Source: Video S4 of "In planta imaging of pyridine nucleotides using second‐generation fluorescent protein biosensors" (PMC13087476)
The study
The authors make Arabidopsis lines carrying genetically encoded sensors for NADPH or for the NADH/NAD+ ratio, in the cytosol or in plastids, and test them in several tissues and on several instruments.

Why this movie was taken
It is part of the root hair imaging. A seedling expresses mCherry-SoNar, an NADH/NAD+ sensor, under the CaMV 35S promoter, sent to the plastid stroma by a transit peptide (TKTP); the labelled bodies are plastids. It grew in a microfluidic device; no drug treatment is mentioned. Spinning disk microscopy, 63x objective, z-stacks (14-17 slices, 1.5 µm apart) every 2 s for 10 min; clock in min:s. Three stacked panels show the same field: top, excitation 405 nm (green, SoNar part); middle, excitation 561 nm (red, mCherry reference); bottom, 405/561 ratio in pseudocolour (scale 0.13-0.51; blue/black low, red/white high; higher means higher NADH/NAD+). The caption swaps the red and green names; the frame labels are followed here. The sensor's identity comes from the caption, not the frames. Scale bar 10 µm.

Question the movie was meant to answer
How do individual plastids in a growing root hair behave over time, in position and in NADH/NAD+ ratio?

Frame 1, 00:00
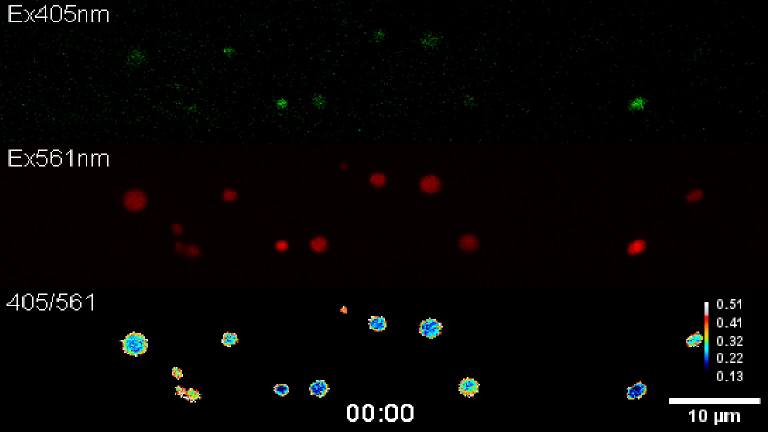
The root hair is a single tip-growing epidermal cell, and the bodies seen here are its plastids. These are probably leucoplasts, the non-green type typical of roots, which import sugar phosphates and ATP to support processes such as fatty acid and amino acid synthesis. In the stroma, enzymes such as plastid glycolytic GAPDH and pyruvate dehydrogenase reduce NAD+ to NADH, while malate dehydrogenase, coupled to malate exchange, can reoxidise it. SoNar is built to read that balance: NADH raises its 405-excited emission while the fused mCherry stays constant and corrects for sensor amount (PMC9763403). In root hairs generally, actin and myosin carry organelles through the cytoplasm, so the movie asks whether each plastid holds its redox state as it travels.

At the start, about a dozen separate plastids, roughly 1 to 2.5 µm across and round to oval, lie scattered in two loose rows along the hair. This fits cytoplasm pressed to the sides by a large vacuole, which is unlabelled. Most have ratios of about 0.2–0.3, but without calibration this does not show how oxidised the stromal NAD pool is. The plastids also line up almost exactly by mCherry: the brightest read lowest (about 0.16) and the faintest highest (0.3 or more). With 405 signal near background, that ordering is expected from a nearly constant offset divided by mCherry, so it is probably not metabolic. A single frame cannot show movement or growth.

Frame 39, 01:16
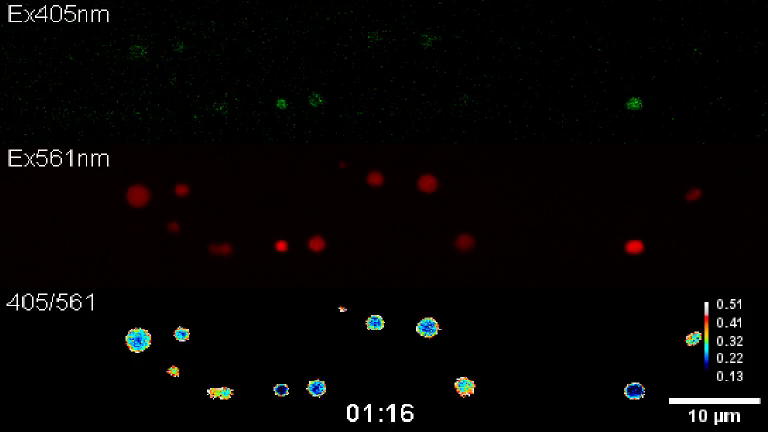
The root hair moves its plastids selectively: a few travel while most of their neighbours stay nearly in place. One small plastid slides about 5 µm toward the largest one during the first 40 s (roughly 0.13 µm/s), then stops short of it. After about 50 s, the faint close pair sets off the other way along the opposite side of the hair, covering about 3.5 µm, most of it between 01:00 and 01:14. Bulk flow would be expected to carry neighbours too, so intermittent actin–myosin transport on separate tracks is more likely, although actin is not labelled here. The pair nearly keeps its spacing, so the two are probably tethered, or are lobes of one dividing or constricted plastid.

Neither trip brings a clear ratio change: the single traveller stays low and the pair remains higher, within pixel noise. That matches their steady mCherry, bright in one and faint in the other, so it does not show that each plastid defends its own stromal NADH/NAD+ balance. The brightest plastid, farther along the hair, turns from oblique to lengthwise and brightens slightly in mCherry; its ratio sits near the scale's floor.

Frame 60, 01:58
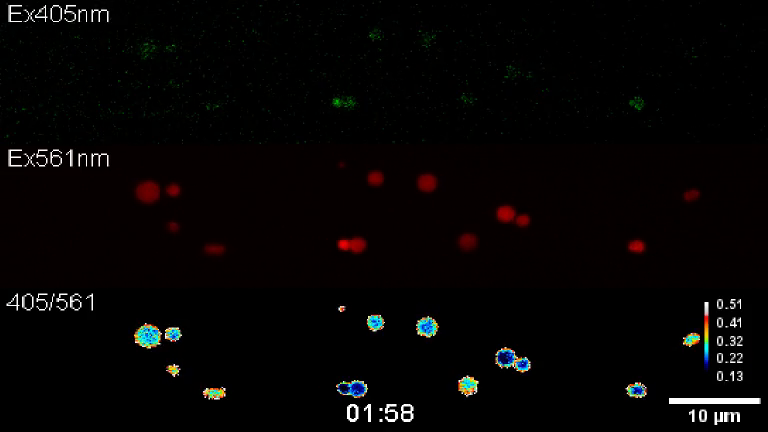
The root hair now shows its fast transport. Two plastids enter from beyond the brightest plastid and cover nearly 30 µm in about 28 s, roughly 1 µm/s on average with a burst near 2 µm/s soon after entry. That average lies within the 0.6–1.5 µm/s reported for organelles and flowing cytosol in tobacco leaf cells, where myosin XI powers streaming (PMC4591342). They pass the brightest plastid without carrying it along, again favouring separate actin tracks over bulk flow. The gap between them opens and closes, so they are distinct plastids on a shared route, probably a cytoplasmic strand or thin layer over the vacuole.

Travelling the opposite way, the small bright plastid sets off after 01:36, touches its neighbour by about 01:46 and nudges it, and from 01:54 both run on together; contact or a shared track could explain this, but fusion is not shown. The brightest plastid stays in place but dims, probably starting to leave the imaged depth.

The newcomers read low throughout, but they are also bright in mCherry. The joined neighbour looks lower too; its 405 and 561 images are offset by motion and its mCherry is brighter than before, so this is not secure evidence of NADH loss. The faint pair briefly compacts into one body, weakening my claim of fixed spacing.

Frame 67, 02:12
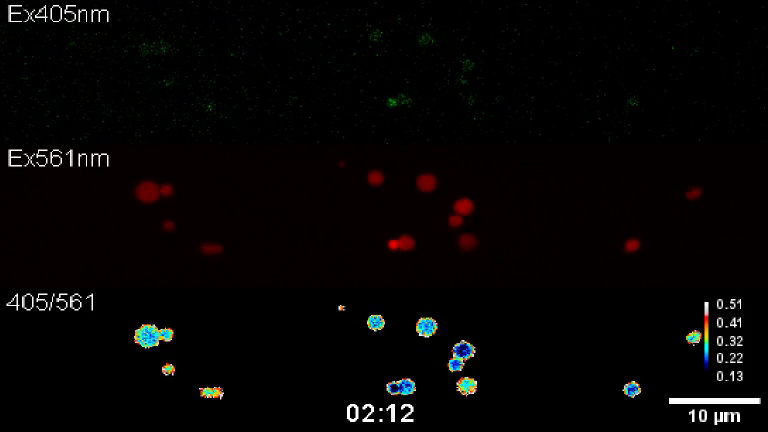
The root hair's two opposing traffic streams slow down together. The incoming plastids drop from about 0.8 to 0.25 µm/s and the joined pair from about 1 to 0.2–0.4 µm/s, while most neighbours barely move. Probably the myosin drive or its actin tracks weaken locally, or the organelles meet crowded cytoplasm.

The smaller newcomer swings around the larger one and takes the lead, at a steady centre spacing of about 2 µm. That suggests adhesion or a tether, with different forces on each. It passes right beside a parked plastid around 02:10 without shifting it, though the z-stack view may hide a depth gap. The earlier single traveller also drifts up against the largest plastid.

The joined neighbour's ratio climbs back as it slows, its two images realign and its mCherry returns to its earlier level, so its dip was probably not NADH loss. The larger newcomer stays low even when slower; it is also among the brightest plastids in mCherry, and brighter plastids read lower across the whole hair, so its low ratio is not evidence of a more oxidised stroma.

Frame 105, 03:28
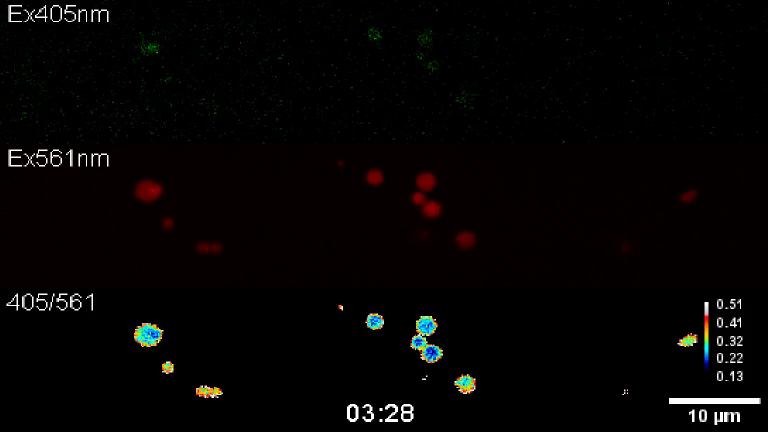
The root hair's traffic ends in parking. The newcomers cover about 2 µm in 12 s, then almost stop beside a stationary plastid by 02:38, suggesting lost myosin drive or tethering to cortical actin or a neighbour. The smaller keeps pivoting and settles between the other two, so its bond to the larger is flexible.

The joined pair slides about 2 µm, then fades while nearly still; the formerly brightest plastid, dimming since before the newcomers passed it, fades with it. Neighbours stay bright, so general bleaching is unlikely to explain this; these plastids are probably leaving the imaged depth, by their own movement or tilt of the hair. Their rising ratios accompany 405 signal sinking into background, so they are not evidence of NADH build-up.

The parked larger newcomer remains among the lowest, but reads slightly higher than while moving, about 0.19 against 0.16, as its mCherry dims by a fifth. The earlier single traveller now overlaps the largest plastid, where a brighter patch suggests stacking rather than fusion. The faint pair shows two lobes again.

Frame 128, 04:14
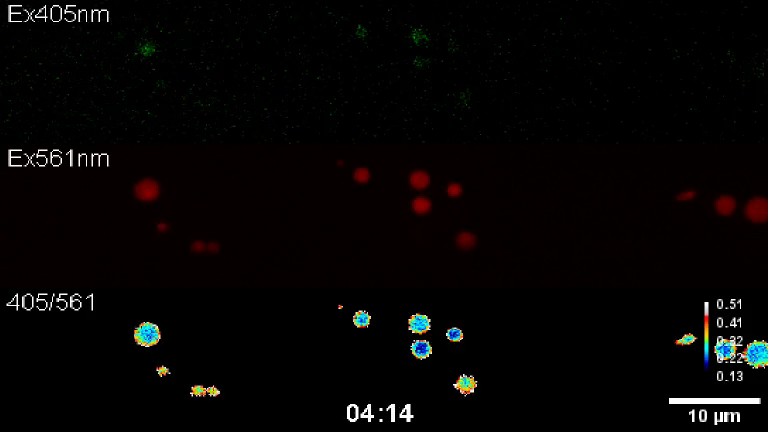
The root hair restarts its traffic, so the parking I described was only a pause. The smaller earlier newcomer stays beside its larger partner until 03:58. It then slips across or between its two neighbours and heads back the way it came, covering about 5 µm in 16 s (roughly 0.3 µm/s), while the partner stays put. Their bond was therefore a releasable contact rather than a lasting tether. Probably the small plastid re-engaged myosin on another actin track, perhaps one of opposite polarity. Meanwhile, two upper neighbours shift about 1 µm the other way, mostly after 04:06, which argues against uniform bulk flow.

Two more plastids, one nearly 3 µm across, enter from the same end as the earlier newcomers. The leader covers at least 4 µm in 8 s (about 0.5 µm/s) and is still about 4 µm short of the slender plastid, which has not moved.

The departing plastid and its partner both stay low in ratio, so separation and restarting bring no clear change, though their mCherry is steady and the ratio mostly follows mCherry. The new arrivals also read fairly low, although the scale labels overlie part of their signal.

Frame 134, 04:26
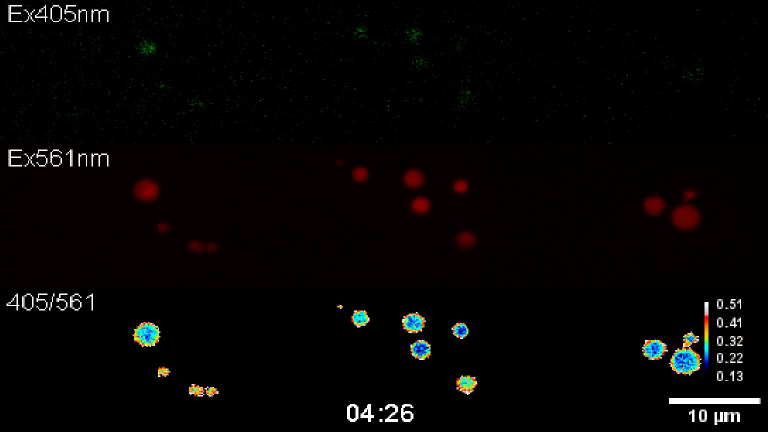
The root hair sustains directional transport of the two new plastids while the slender plastid beside their route resists it. Both newcomers cover about 8 µm in 12 s (roughly 0.65 µm/s, with uneven steps) and keep a centre spacing near 3.7 µm as the larger, about 3 µm across, swings to one side. Shared myosin-driven transport along one cytoplasmic strand, or a flexible link, could explain this. The leader and then the larger plastid pass the slender one, which shifts only about 0.3 µm the opposite way, tilting and looking shorter. It is probably anchored, and is jostled or rotated by passing neighbours or by its own tracks.

The plastid that restarted earlier slows to about 0.06 µm/s, so its run was brief.

Once clear of the scale labels, both newcomers read about 0.2–0.25, as expected for plastids of their mCherry brightness, so this says little about how oxidised their stromal NAD pool is. Their 405 images already trail by about 1.5 µm or less, and that offset can lower the ratio further.

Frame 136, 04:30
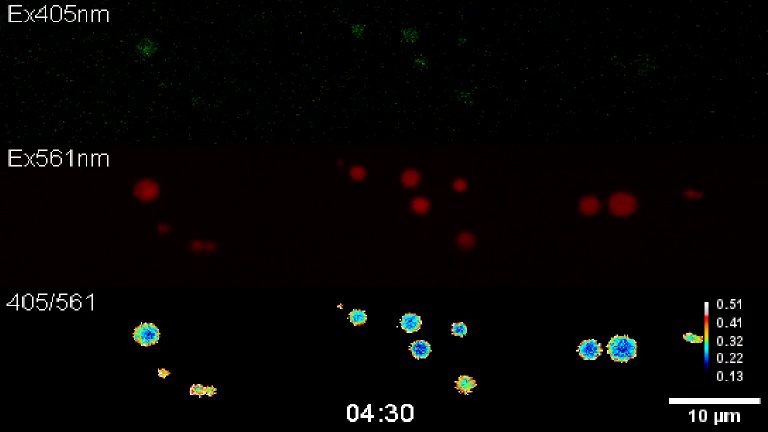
The root hair is now driving the two newcomers at the fastest speed seen so far. They go from roughly 1.2 µm/s in the first 2 s to about 2.3 µm/s in the next, while plastids farther along shift at most about 0.4 µm. Probably both have left the drag around the slender plastid and engaged more myosin XI on well-aligned actin bundles, though fast streaming confined to one strand would look similar. The larger plastid swings in directly behind the leader and their spacing stays near 3.5 µm, which fits a shared track or flexible link.

The slender plastid barely moves and becomes elongated again once they have gone, supporting anchorage with temporary deformation or rotation.

The newcomers' ratios look lower still, but their faint 405 images now trail their mCherry images by nearly 3 µm, more than half of the distance covered in the last 2 s. Their low readings are therefore unreliable.

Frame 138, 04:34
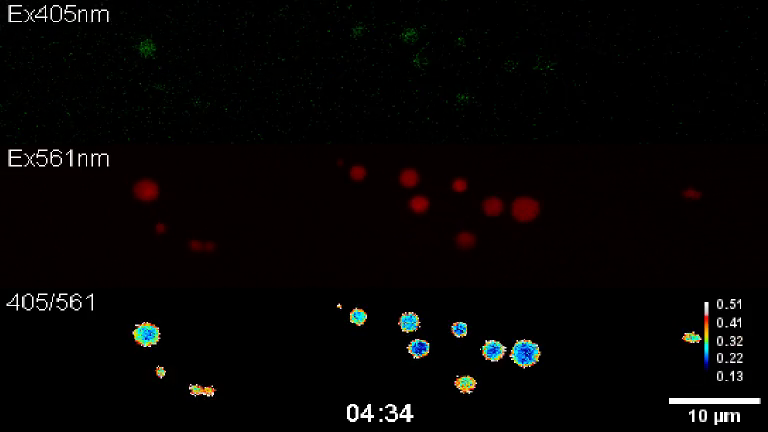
The root hair drives the two newcomers faster still, then slows them before they reach the parked cluster. Both cover about 6 µm in 2 s (roughly 3 µm/s, the peak so far), then about 4.5 µm in the next 2 s. Their spacing stays near 3.6 µm although one is clearly larger, so they probably share one cytoplasmic strand streaming along myosin-driven actin, or are flexibly linked; independent pulling would more likely separate them. They slow together while still about 4 µm from the nearest cluster member, so collision is unlikely; thicker cytoplasm or fewer aligned actin bundles could be the brake. Cluster plastids shift only about 0.2 µm, so this flow remains local.

The newcomers still read low, but their 405 images trail by about 2–3.5 µm, more at peak speed. This fits a lag of about 1 s between exposures: their ratio now largely divides background by mCherry and cannot report stromal NADH/NAD+.

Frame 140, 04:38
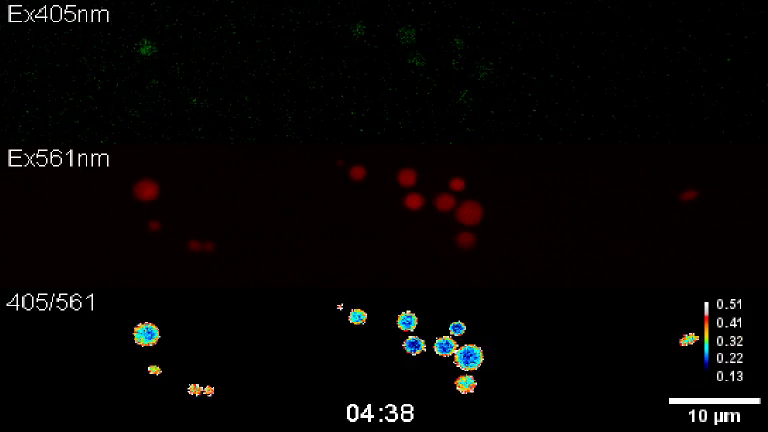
The root hair slows its two newcomers on reaching the cluster but does not stop them. The leader drops from about 2.3 to 1.3 µm/s while the larger follower still does about 1.7, then settles near 1.4. Their spacing shrinks from 3.6 to about 2.9 µm, nearly touching, so any link is not rigid. The leader braking first suggests local resistance, or slower streaming where cytoplasm is crowded.

The leader passes between two parked plastids and the larger one is now between them; each shifts by 0.2 µm or less, so they are probably anchored or at another depth. The parked plastid ahead moves about 0.6 µm in the travel direction before visible contact, suggesting that the cytoplasm around it is dragged along. My earlier separate-tracks view should therefore allow some local flow.

The larger newcomer's 405 image still trails by about 1.5 µm, so its low ratio still cannot report stromal NADH/NAD+. The parked plastids show no clear ratio change as the traffic passes.

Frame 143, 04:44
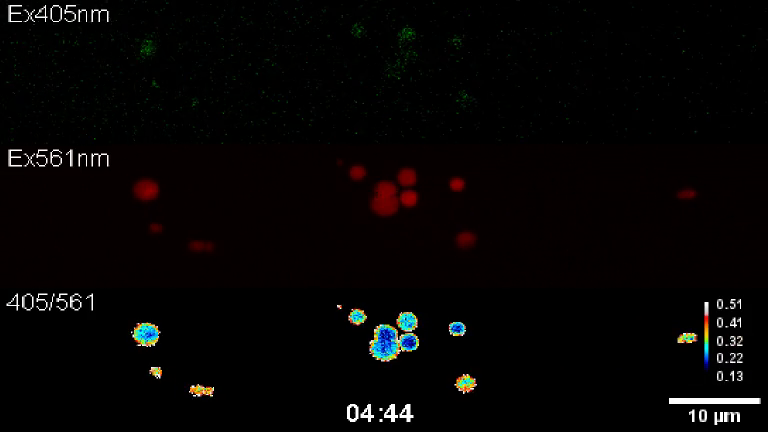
The root hair pulls its two newcomers through the cluster, where the earlier braking proves brief. The leader slows to about 0.7 µm/s, then recovers to about 1.1 and 1.5 µm/s as it passes over or under the bright parked plastid, which is the larger of the first two newcomers. The second pair's larger plastid goes from roughly 1.1 to 1.9 µm/s and draws level beside its leader, overlapping at a centre spacing near 1.5 µm. Local crowding followed by renewed myosin-driven flow would explain this. The changing spacing argues against a rigid link.

The bright parked plastid is carried about 0.6 µm in the travel direction as the traffic passes over it, and shows no secure recoil afterwards, so it is loosely held rather than clearly on an elastic tether. Its close upper neighbour barely moves, so drag is very local. The leader and parked plastid separate cleanly, without fusing.

The leader reads highest at its slowest and lower on re-accelerating, as expected from exposure lag rather than stromal NADH/NAD+ change. The bright parked plastid stays low throughout, in line with its bright mCherry.

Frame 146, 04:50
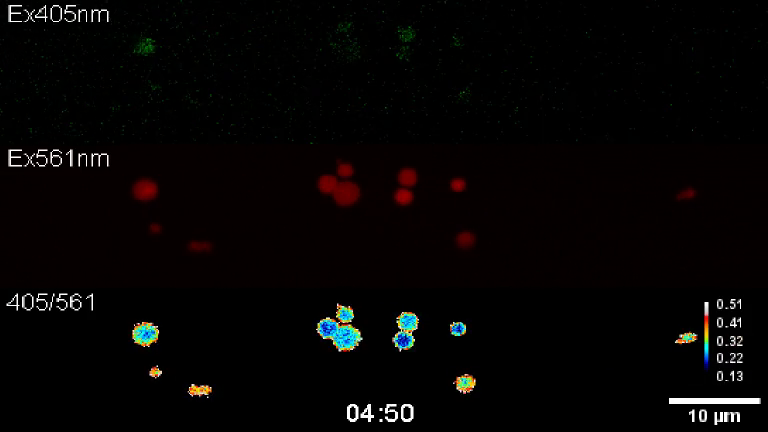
The root hair carries its two newcomers out of the bright parked plastid's neighbourhood and past the next plastid, reordering them. The smaller leader goes from about 0.9 to 1.4 and back to 0.9 µm/s, while the larger rises from 0.5 to nearly 0.9. Their centre spacing grows from 1.5 to 2.2 µm as the leader pulls ahead again, so their contact is flexible.

The plastid beside their route moves about 1.3 µm the same way, mostly before they draw level, which supports local flow. It almost stops beside a tiny stationary body, perhaps an obstacle, an anchored small plastid or its own extension.

The bright parked plastid creeps another 0.6 µm after the traffic, while its upper neighbour stays still; loose anchorage or residual flow would explain this.

The larger newcomer's ratio rises as its 405 and mCherry images realign, although the leader's trailing 405 signal may add to it. The leader's low reading remains unreliable, so neither shows a redox change.

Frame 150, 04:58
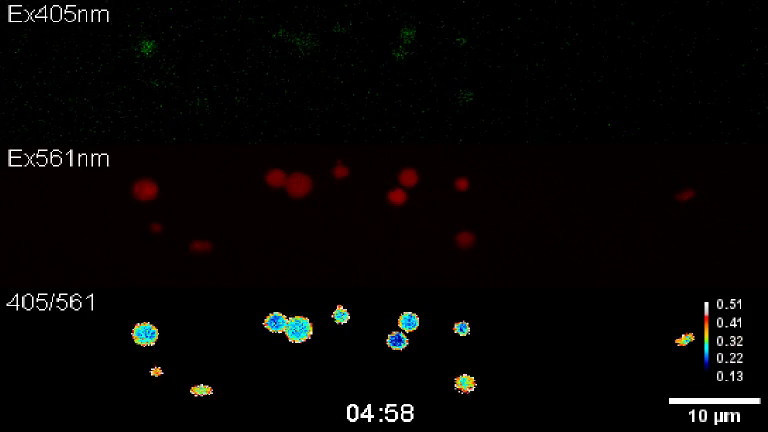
The root hair keeps its two newcomers moving at a moderate pace, and leaves the plastid beside their route behind. Both cover 5–6 µm in 8 s (about 0.7 µm/s). The larger one first closes in (0.84 against 0.63 µm/s), then the leader speeds up and their spacing widens from 1.9 to about 2.6 µm as the larger swings in behind. They probably share a streaming strand, with each engaging its drive unevenly.

The plastid left behind creeps about 0.5 µm, then halts under the tiny stationary body, which looks more like its own anchored extension, perhaps a stromule, although contact with a small neighbour remains possible.

The bright parked plastid advances about 0.5 µm in the final 2 s, long after the traffic passed, so my residual-flow idea weakens and its own intermittent transport becomes likelier.

The larger newcomer's two images now roughly align, and its ratio settles near 0.25. That is less distorted by motion, but it is also the value expected from its mCherry brightness, so it does not by itself report stromal NADH/NAD+. The leader's slight rise remains uncertain.

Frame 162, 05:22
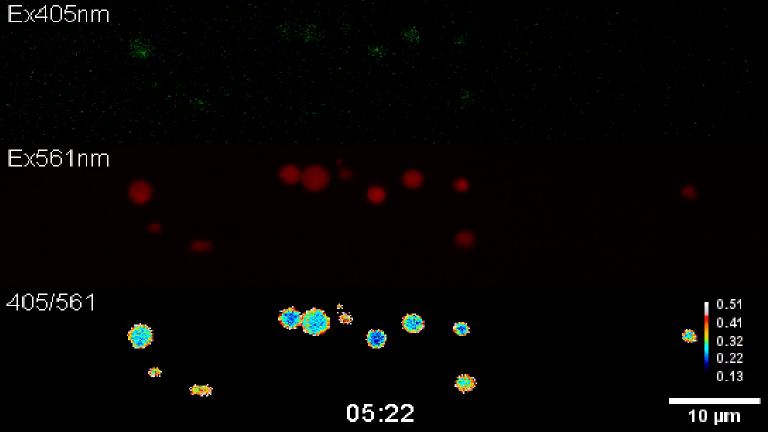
The root hair reverses the direction in which it carries the two newcomers. They stall until about 05:02, move on about 2 µm by 05:10, then return nearly 4 µm by 05:22 in uneven steps. The larger leads on the way back and their spacing stays about 2.7–3 µm, so the two probably adhere for now. They may have switched to an oppositely oriented actin track, or the local flow may have reversed. The plastid beside the tiny body favours a shared local influence: it creeps forward, then turns back about 1 µm in step with them.

That plastid also fades, probably changing depth, so its higher ratio is unreliable. The tiny body stays put as a gap opens, which weakens my stromule reading.

The bright "parked" plastid advances about 2.4 µm in two bursts, the second against the newcomers' direction, so intermittent transport of its own now looks likelier than residual flow.

With slower motion, the newcomers hold ratios near 0.2–0.25 through the reversal. Their mCherry hardly changes either, so this shows no clear stromal NADH/NAD+ change but is a weak test.

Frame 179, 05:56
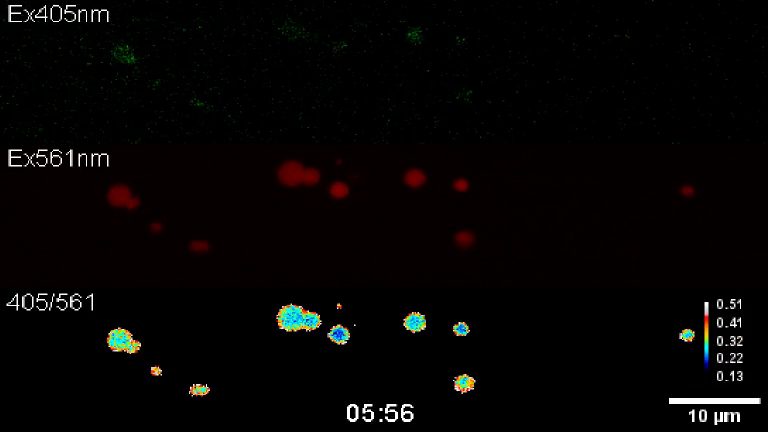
The root hair ends its backward transport of the two newcomers by turning the pair end for end. The larger slides back over or under the smaller, almost eclipsing it at 05:28, and by 05:40 they have swapped places about a shared midpoint, then stay put about 2 µm apart. Adhering plastids pivoting through depth would explain this, as would opposite pulls from nearby actin tracks; uniform local flow would not.

The bright "parked" plastid travels about 4 µm toward them at roughly 0.2 µm/s, then halts by 05:44 without touching, more evidence of intermittent transport of its own. The earlier single traveller re-emerges from the largest plastid and pivots around its edge, confirming stacking, not fusion. The two drift together by about 0.6 µm until 05:50; in the last 6 s the largest slides away about 1.2 µm while the traveller stays at its rim, nearly in place, so their hold is loosening.

The plastid beside the tiny body fades almost completely while that body persists, further weakening my stromule reading.

At rest, the newcomers read about 0.25 and the bright plastid near 0.2, so transport and contact bring no clear stromal NADH/NAD+ change.

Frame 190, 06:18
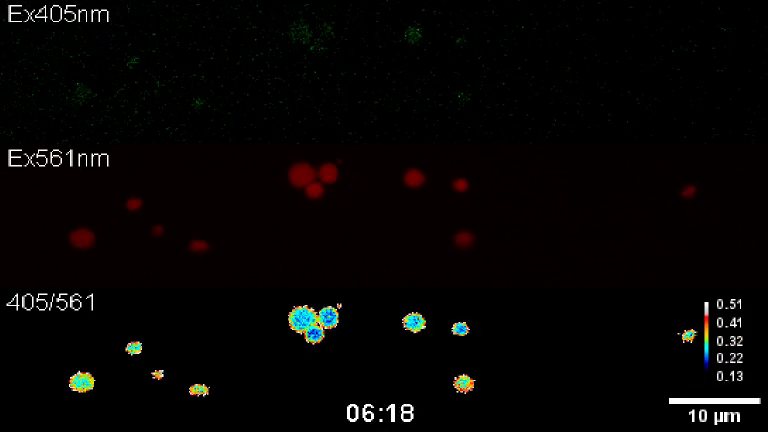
The root hair moves its largest plastid out of contact with the earlier single traveller, which stays almost in place, completing the separation that had begun. The largest first slides about 3.4 µm along the hair in 12 s, then turns and crosses toward the other side, accelerating to roughly 0.5 µm/s. Probably it switched actin tracks, perhaps onto a strand across or around the vacuole; its nearly still neighbours argue against bulk flow.

The bright plastid resumes its intermittent transport and now touches the newcomers, slipping about 2.7 µm beneath them in projection. The smaller newcomer slides about 2 µm the opposite way and the larger about 1 µm. Opposing pulls fit better than shared flow, and their outlines remain distinct, so fusion is not shown.

The smaller newcomer reads slightly lower as it clears the larger and its own mCherry strengthens. The largest plastid's ratio rises slightly as its mCherry dims with movement, so neither change is secure evidence of altered stromal NADH/NAD+.

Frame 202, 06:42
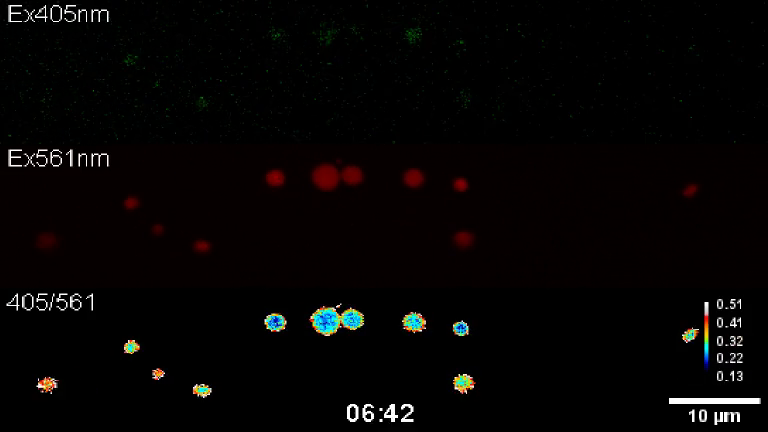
The root hair moves the bright plastid and the two newcomers apart in opposite directions. The bright plastid first slides about 1.4 µm in 4 s under the larger newcomer's edge while both newcomers stay still. After 06:26 the newcomers move the other way in step, about 2.6 µm at 0.16 µm/s, keeping their 2.9 µm spacing. The bright plastid travels 4.3 µm in all and separates intact by 06:34, so this was contact, not fusion. Oppositely oriented actin tracks are a likely cause, with the newcomers still adhering. The tiny body stays put as they pass, so it is probably anchored independently.

The largest plastid nearly vanishes within 4 s, but a very faint body continues along the same path and brightens about 4 µm farther along by 06:42. This suggests a journey through depth by the same plastid, and its high ratio reflects weak signal.

The bright plastid stays near 0.2 after separating, so contact brings no clear change in stromal NADH/NAD+. The smaller newcomer reads slightly higher again as its mCherry dims a little, so this too is not evidence of a redox change.

